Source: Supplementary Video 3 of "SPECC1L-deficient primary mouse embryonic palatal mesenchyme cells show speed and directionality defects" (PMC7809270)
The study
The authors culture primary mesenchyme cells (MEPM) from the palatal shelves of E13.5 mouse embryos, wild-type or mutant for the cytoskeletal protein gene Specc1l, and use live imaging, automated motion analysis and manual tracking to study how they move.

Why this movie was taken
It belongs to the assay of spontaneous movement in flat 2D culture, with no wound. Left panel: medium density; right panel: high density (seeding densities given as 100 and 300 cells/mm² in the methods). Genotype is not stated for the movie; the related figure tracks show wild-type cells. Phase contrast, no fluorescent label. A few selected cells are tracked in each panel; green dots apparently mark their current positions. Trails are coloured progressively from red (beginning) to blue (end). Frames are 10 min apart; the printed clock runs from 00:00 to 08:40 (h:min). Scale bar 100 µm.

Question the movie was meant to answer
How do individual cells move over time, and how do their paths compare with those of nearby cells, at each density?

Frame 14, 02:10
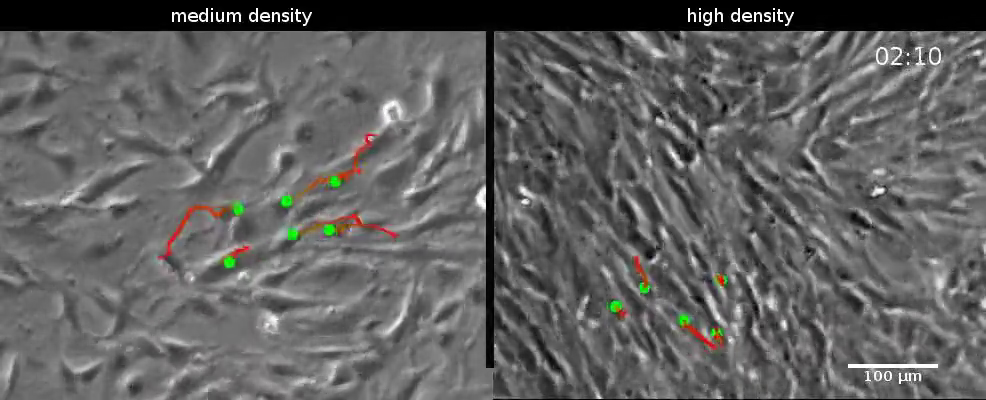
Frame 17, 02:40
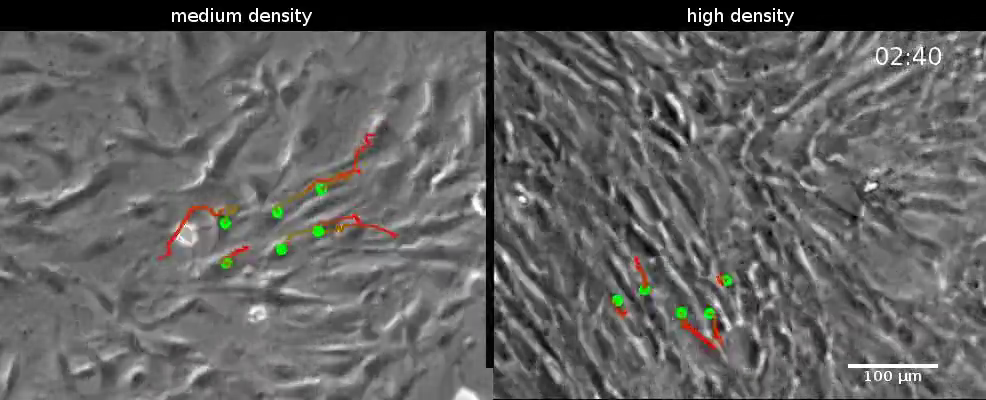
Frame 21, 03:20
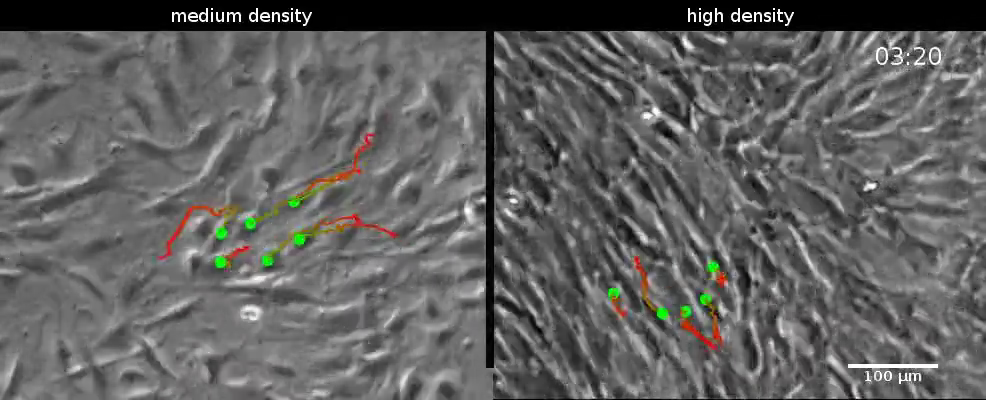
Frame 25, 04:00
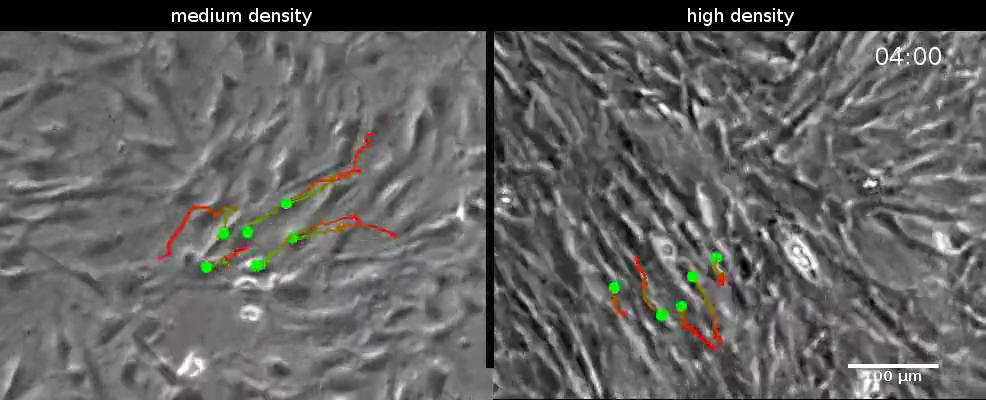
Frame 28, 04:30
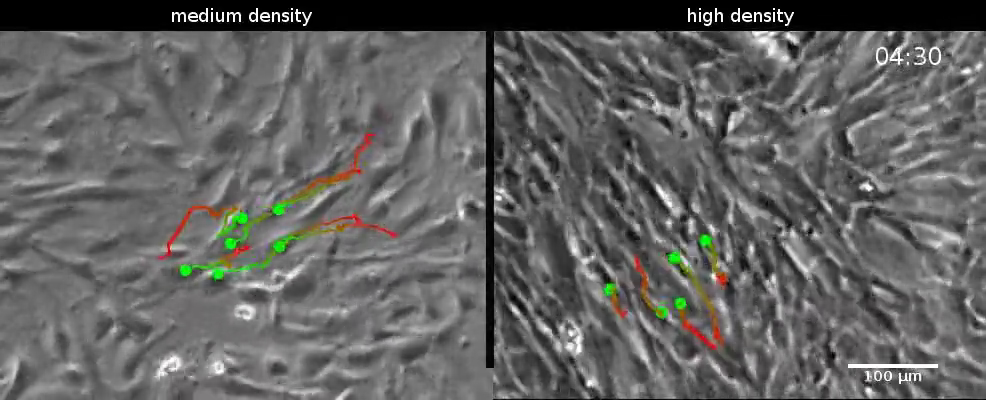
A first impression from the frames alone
Two separate streams funnel into one narrow lane, which also carries opposing traffic. Seen: the upper and lower marked groups start on separate routes, then their tracks converge until several are nearly superimposed. The sixth cell leaves through the same corridor the opposite way. Open substrate gave no wound or free edge to explain the merging. Inference: an attractive but non-polar guide, such as matrix deposited or aligned by earlier cells or an unlabelled strand of neighbours, may set the route while each cell chooses its direction. Chemotaxis alone would not easily give opposite directions in one lane. The tracked cells were selected, so the lane may look more special than it is.

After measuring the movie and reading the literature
Cells converge, but the opposing cell leaves alongside
Five marked cells drew modestly closer while moving one way, and the single marked cell going the other way took its own path beside theirs, among unmarked cells also moving its way, rather than sharing their lane.

First, what failed or is missing. A whole-field test for antiparallel streams came out against them, in this field and in 4 of 4 Video 2 panels. Matrix was not imaged and every cell could not be tracked, so the cause is untested.

Five of six marked cells drift down-left; the sixth, A, leaves up-right. The first reader saw two streams merging into one lane with opposing traffic.

The merging is modest. The upper and lower pairs are 83 µm apart at frame 1, 43 at frame 14 and 31-34 between frames 26 and 44, so most of it precedes the frames cited. Farther along, B and D overlie, F crosses, and E turns away. Later cells fall on earlier paths more than shuffled tracks would (0.40 against 0.24, p=0.02), but not at a looser radius (p=0.12). The reuse is mostly C behind D and F behind E: 81 of 200 positions, against about 50 of 800 between pairs, with the reused cell about 62 µm ahead. That looks like short files.

The one opposing cell does not share the lane. A passes C at 15 µm, lies on another's earlier path in 2 of 250 positions, and ends at least 71 µm from any track. It moves beside unmarked cells going its way: with windows near marked cells removed, each of the two strips 30-90 µm above the corridor moves up-right in 9 of 9 time blocks, and three of three clear traces at +50 µm other than A do the same. The reverse stream is not clean. Unmarked material inside the corridor shows no down-left bias, and a kymograph at its centre shows both directions. Two-way use by unmarked cells is therefore not excluded.

Steps follow nearby cell bodies (0.80 against 0.58 with the centre removed), though at 50-90 px the excess almost vanishes (0.74 against 0.69) and part of the nearer signal may be the cell itself. The field has a general bias to this axis. In Video 2, motion follows body axis in 4 of 4 panels. So a guide setting axis but not direction is compatible with the movie; whether it is neighbours, shape or deposited matrix cannot be told.

The paper calls low-density tracks uncorrelated, though Fig. 5f shows a path used both ways. Two-way motion along a shared axis is known in dense neural progenitors (PMC11923915). What is left is one local example from six hand-picked cells.

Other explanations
1. Deposited matrix or membrane trail as main guide (about 15%). For: reuse excess, p=0.02 at 12 µm; fine-scale body axis in frames 1-6 does not predict later steps (0.50 against 0.48), so cell layout alone did not fix the lane. Against: 81 of 200 within-pair but only about 50 of 800 cross-pair and 2 of 250 for A; reused cell is a median 62 µm ahead, near cell length. Matrix is not imaged: untested.

2. Selection by the trackers contributes (about 60%; not exclusive). Cells were few and selected and tracked by hand. Unmarked material in the corridor has no down-left bias, which favours this.

3. True two-way lane used by unmarked cells (about 20%). For: mixed traces at 0 µm. Against: A itself stays off it. Overlays hide much of the corridor.

4. A-C identity swap at frames 31-33 (about 5%): 15 µm apart, but the drawn trail joins A to the up-right path.

5. Drift or repeated frames (below 2%).

6. Chemotaxis: not tested; opposite directions make it unlikely as sole cause.

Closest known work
Nearest: PMC11923915 (opened, passages): elongated neural progenitors align without head or tail and move back and forth. Same: shared axis, either direction. Differs: dense, other cell type, ratchet walls. Left as new: only one example in sub-confluent palatal mesenchyme.

PMC9120158 (opened, passages): antiparallel endothelial streams on grooves. Differs: grooves, confluence; my whole-field test found no such order here.

PMC8257581 (opened, passages): MDCK cells leave footprints that guide later paths, shown with conditioned substrates. Differs: isolated cells; matrix untested here.

PMC10431708 (opened, passages): fibroblast tracks followed by cancer cells, with a removal test. Differs: follower cell type.

PMC10198726 (search opening only): neural crest fibronectin remodelling and model.

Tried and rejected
My first reading, two clean antiparallel streams as a general feature, is withdrawn: no sideways anticorrelation at 50-90 µm in this field and none in Video 2, and no down-left bias of unmarked material in the corridor. The local shear (11.8 µm/h; 0.5% of random placements as large) used an axis chosen from the tracks, so it is descriptive only. Video 2 medium panels are weakly ordered: nematic >0.5 in 34 of 186 WT and 23 of 164 MUT blocks, against 44 of 80 and 51 of 113 at high density; minority fractions there pool time and do not show simultaneous opposing traffic. Early axis predicted nothing at fine scale, some at coarse (0.76 against 0.61). Kymograph at -80 µm shows an up-right trace, against a down-left lower stream. First flow script gave no output. Oblique shading may bias axis estimates. Video 1 (wound assay) not opened.

